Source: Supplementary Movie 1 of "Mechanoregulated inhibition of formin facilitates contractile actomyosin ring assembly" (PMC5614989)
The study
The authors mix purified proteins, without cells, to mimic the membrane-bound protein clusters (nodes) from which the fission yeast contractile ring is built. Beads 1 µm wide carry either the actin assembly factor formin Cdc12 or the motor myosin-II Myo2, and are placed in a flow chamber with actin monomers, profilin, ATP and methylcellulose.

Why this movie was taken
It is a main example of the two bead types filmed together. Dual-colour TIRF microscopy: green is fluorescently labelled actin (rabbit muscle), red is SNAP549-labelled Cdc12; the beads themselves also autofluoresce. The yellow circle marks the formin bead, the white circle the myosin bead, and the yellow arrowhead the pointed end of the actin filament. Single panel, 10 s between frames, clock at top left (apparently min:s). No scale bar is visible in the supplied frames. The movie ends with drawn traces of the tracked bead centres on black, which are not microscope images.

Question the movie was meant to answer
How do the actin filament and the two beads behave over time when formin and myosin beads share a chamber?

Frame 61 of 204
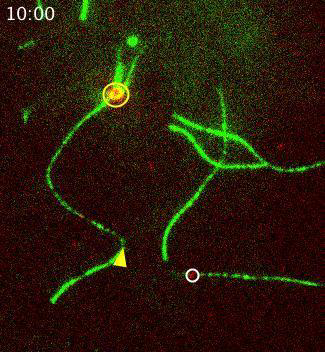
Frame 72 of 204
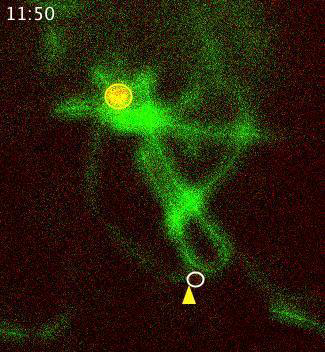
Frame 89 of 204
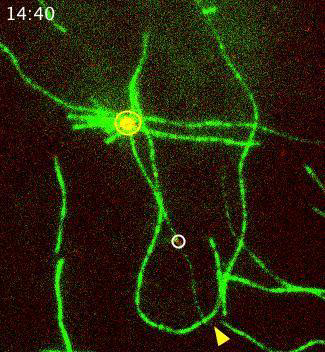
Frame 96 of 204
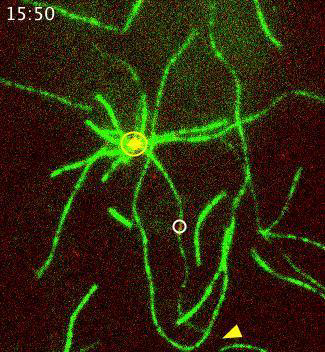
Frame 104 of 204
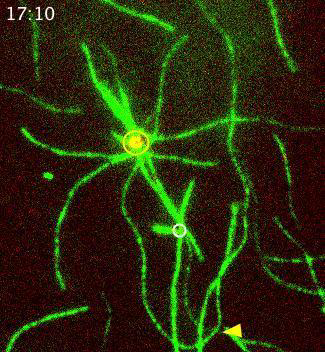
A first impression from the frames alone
The Cdc12 bead appears to capture ready-made filaments by their ends, as well as building its own. Seen: at 10:00 bright filaments lie clear of formin with their blunt ends facing it. By 10:30 one of them reaches the bead, and bright filaments in this direction stay joined to it for minutes. At 15:00 a long free filament lies detached to one side of the bead. By 15:50 a filament of similar length and orientation is rooted on the bead, and it remains there to about 19:40. A new filament that long could not have grown in 50 s at the marked filament's earlier pace. Established: formins can bind existing barbed ends. Inference: the aster mixes captured and newly nucleated filaments, so a node could recruit neighbouring actin and gain tethers or links without nucleating them. The notes call these filaments only further active formins or filaments gathered against the bead. Crowding by methylcellulose could instead hold them side-on.

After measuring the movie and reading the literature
Free actin filaments slide past the formin bead
Ready-made actin filaments drift up to the formin bead and stay beside it, but in the three filaments I followed the free end was later seen off the bead, so the movie shows side-on contact and does not show lasting capture by the end.

The first reader proposed that the Cdc12 bead catches ready-made actin filaments by their ends. Two tests that would settle it cannot be run here: beads without formin, and two-colour filaments. What the pixels allow is whether the free end stays on the bead and whether growth drops to the formin rate.

Free filaments do reach the bead, in 3 of 3 followed. The right-hand one closes from 63 to 15 px between frames 60 and 64; the left-hand one is separate from frame 82, growing from 54 to 134 px before touching the aster at 96. A third does so in Movie 2.

In 3 of 3 the end is afterwards seen off the bead. The right filament slips underneath and at 69 ends 30 px from the bead centre across a dark gap. The left filament's end is clear at 97, 101 and 103; in the other five frames from 96 to 103 it overlaps the aster. In Movie 2 it is off the beads at 93-95, 100 and 102.

Growth did not slow at contact in either testable filament. The left one lengthens at 6.4 px per frame free and 6.0 after contact, against 2.55 for the marked Cdc12 filament; its speckles show that the near end is the growing, barbed one. The Movie 2 filament grows about 2.8 before and 2.7 just after contact, against 1.46 for the formin filament. One measurement goes the other way: at 95-102 it falls to 1.36. Its end is visibly off the beads then, so bead-bound formin is not an obvious cause, but the slowing is unexplained.

After 103 the left filament's end is hidden, and this is where it looks rooted. Its speckles still match, and tip-to-bead distance is below its 183 px length in 16 of 16 frames, two of them marginally. That favours contact with the side.

What holds the filaments is untested. The chamber holds 0.8% methylcellulose, and bundling is reported above about 0.2%, at higher actin. Weak side-binding is conceivable, since mDia1 is found along filament cores. Brief capture within 10 s, or late capture inside the aster, is not excluded.

The paper's passages and Figs 1-4, 6 and S1 do not discuss these filaments. Useful residue: a filament that looks rooted on a bead need not have been made by it.

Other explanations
1. Lasting barbed-end capture by bead Cdc12 (about 8%). For: L's barbed end does face the bead; formins are known to bind barbed ends; the end is hidden after 103; Movie 2 growth later slows. Against: 3 of 3 ends seen off the bead, no slowing at contact in 2 of 2, and in Movie 2 the end is off the beads during the slow spell.
2. Weak side-binding by Cdc12 or bead chemistry (about 20%; overlaps the main view and differs only in what holds the filament). For: long residence; mDia1 dimers seen along filament cores. Against: contact point slides; no Cdc12 evidence here.
3. Brief end capture and release between frames (about 12%). The end overlaps the aster in 5 of 8 L frames and 10 s intervals cannot exclude it; no lasting rate change in L.
4. A different filament grew from the bead while the free one left (under 3%). Against: continuous frames, matching speckles.
5. Pointed end at the bead. Rejected for L and for the Movie 2 filament, whose near end gains length; untested for A.

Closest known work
Nearest opened: PMC2443286, methylcellulose above about 0.2% bundles F-actin. Same agent; no beads or formin, more actin. What is left as new is only the practical point that filaments can look rooted on a formin bead without being made by it.
PMC5614989 (opened, source): same assay; formin-nucleated filaments and myosin capture.
PMC9816646 (opened): mDia1 dimers at barbed ends and around filament cores; other formin, no beads.
PMC4660045 (abstract only): mDia1 displaced by capping protein slides along the filament.
PMC3281059 (abstract only): N-WASP-coated nanofibres and beads held through filament bundles.
No paper on Cdc12 beads capturing preformed filaments was found in six searches; formin binding to existing barbed ends in general is established knowledge.

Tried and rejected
Brightness as a test for inserted dim formin-made actin: confounded by fading along the filament, focus and the aster's own light. Speckle polarity and growth rate for A: correlations too low, overlapping filaments. Frame loss or splice: none seen. A after frame 70: blurred and merged, not followed. Whole-filament length in Movie 2: far end leaves the field, so speckle lag was used instead.

